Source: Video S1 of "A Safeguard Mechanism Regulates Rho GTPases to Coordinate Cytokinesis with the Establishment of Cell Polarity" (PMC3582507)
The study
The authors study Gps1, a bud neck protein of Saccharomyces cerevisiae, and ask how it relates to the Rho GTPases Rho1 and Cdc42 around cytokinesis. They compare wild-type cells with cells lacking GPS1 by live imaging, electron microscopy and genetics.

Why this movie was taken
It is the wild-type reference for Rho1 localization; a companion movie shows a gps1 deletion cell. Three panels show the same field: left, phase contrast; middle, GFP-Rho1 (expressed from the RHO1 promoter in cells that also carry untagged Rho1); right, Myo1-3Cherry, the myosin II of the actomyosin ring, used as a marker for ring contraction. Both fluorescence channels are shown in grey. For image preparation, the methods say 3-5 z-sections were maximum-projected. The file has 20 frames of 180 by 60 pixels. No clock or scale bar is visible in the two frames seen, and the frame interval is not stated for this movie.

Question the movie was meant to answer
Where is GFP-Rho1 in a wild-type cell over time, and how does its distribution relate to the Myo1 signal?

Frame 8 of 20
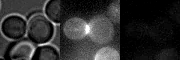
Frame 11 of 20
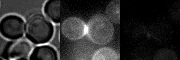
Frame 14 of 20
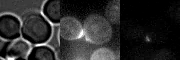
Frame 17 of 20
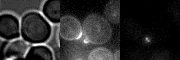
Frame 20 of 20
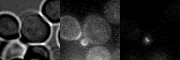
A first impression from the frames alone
Division-site Rho1 is unequal between the two cells, and the daughter's share lasts much longer. When the faces resolve at frame 14 the daughter has the strong patch and the mother only a weak line, which is nearly gone by frame 17. The daughter's crescent is still visible at frame 20. Daughter-specific septum degradation and wall repair are known, so extra Rho1 there could be functional. It could also reflect slower removal, a longer daughter G1, or uneven partition before separation. The saturated band hides whether the inequality already exists before frame 13.

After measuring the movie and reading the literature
Daughter cell keeps more Rho1 after division
In the one normal dividing yeast pair filmed, the daughter's cut-off face kept a brighter patch of the growth regulator Rho1 than the mother's while the mother built up Rho1 in her next bud, a pattern the source paper's own first diagram already draws.

Three tests this claim needs could not be run: a second wild-type Rho1 movie, unclipped z-stacks that separate the faces before frame 13, and any perturbation of cause. What follows rests on one wild-type movie of one pair (1 of 1), plus one wild-type still pair in the paper.

When a yeast cell divides, Rho1 gathers at the neck to help close it and build the septum. In Video S1 the two faces become distinguishable at frames 13-14. The daughter, the smaller left-hand cell, then has a bright Rho1 crescent and the mother a weaker line. The mother-side peak is 0.27-0.55 of the daughter's over frames 13-20. Clipping does not make the late difference, because frames 19-20 are unclipped. Against this, mask averages are almost equal in frames 14-15, and rim maxima are close in frames 14, 15 and 17; I attribute this to daughter signal leaking into the touching mother face, but cannot prove it.

That the daughter's share lasts longer is not settled. Peak heights fall alike on both sides from frame 14 to 20, while integrated signal falls less in the daughter (x0.82 against x0.59). The mother's line is also not nearly gone by frame 17 in the lower face.

The first reading left out the mother's new site. Myo1 reappears beside her neck by frame 12, Rho1 builds up there and a bud grows. Counting face and bud together, the mother ends with more polarised Rho1 than the daughter. The simplest account is that she re-polarises at once while the unbudded daughter keeps Rho1 at its birth scar. The order of events is seen; transfer from face to bud, and any role in wall repair, are untested.

Two gps1 deletion movies look daughter-biased by eye, but measurement confirmed neither.

The source paper already contains the pattern. Fig 1A draws a thick daughter bar over a thin mother bar, then Rho1 only on the daughter's scar and in the mother's new bud. Fig S1B shows it in another wild-type pair, and Fig S5A shows a daughter crescent of Fks1, a Rho1 effector. The wild-type kymograph in Fig 3D shows no obvious lasting daughter line, which counts somewhat against. The passages read do not discuss the inequality, and Fig 3B does not split the sides. Limited searches found no separate measurement. All that is left as new is a side-by-side measurement in a single pair.

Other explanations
Not mutually exclusive. 1. Dedicated daughter wall repair after daughter-specific septum digestion: about 25% as a contributor. For: daughter Fks1 crescent; the paper states Ace2-dependent daughter-specific enzyme expression. Against: no wall, activity or ace2 test. 
2. Slower removal in the daughter: about 20%. For: integrated masks x0.82 vs x0.59. Against: peaks x0.60 vs x0.61 with a clipped daughter start. 
3. Optical: maximum projection, focus or edge-on viewing plus leakage: about 10%. For: near-equal mask means at f14-15. Against: unclipped f19-f20 and the S1B pair. 
4. More GFP-Rho1 overall in the daughter: about 5% as sole cause. Cytoplasm is 180/108 at f1 but 84/75 at f12. 
5. Daughter crescent is its own next bud site: about 10%. For: it shifts. Against: no Myo1 and no bud by f20.

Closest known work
Nearest: PMC3582507 (source, opened): same protein, same asymmetry, drawn in Fig 1A and visible in Fig S1B. Left as new: only a side-by-side measurement in one pair. PMC4038553 (passages opened): Rvs167 stays on both mother and daughter sides after ring contraction; no Rho1 side inequality in those passages. PMC4951512 (review, passages opened): Rho1 moves from bud tip to neck; no daughter-retained pool in those passages. PMC2756959 (not opened, listing only): longer daughter G1, bears on why the daughter re-polarises later.

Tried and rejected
Rim maxima from circle fits: mother rim picks up daughter signal at the contact; gave near-equal peaks, reported as evidence against. Two-Gaussian fits: unstable where clipped or where the bud intrudes; no claim before f13. Integrated masks: unequal areas and leakage; sums favour the daughter, means do not at f14-15. Profiles in S2 and S3: mixed or unresolved, so no measured repeat is claimed. Idea that both faces fade at the same rate: withdrawn, since peaks and integrals disagree.

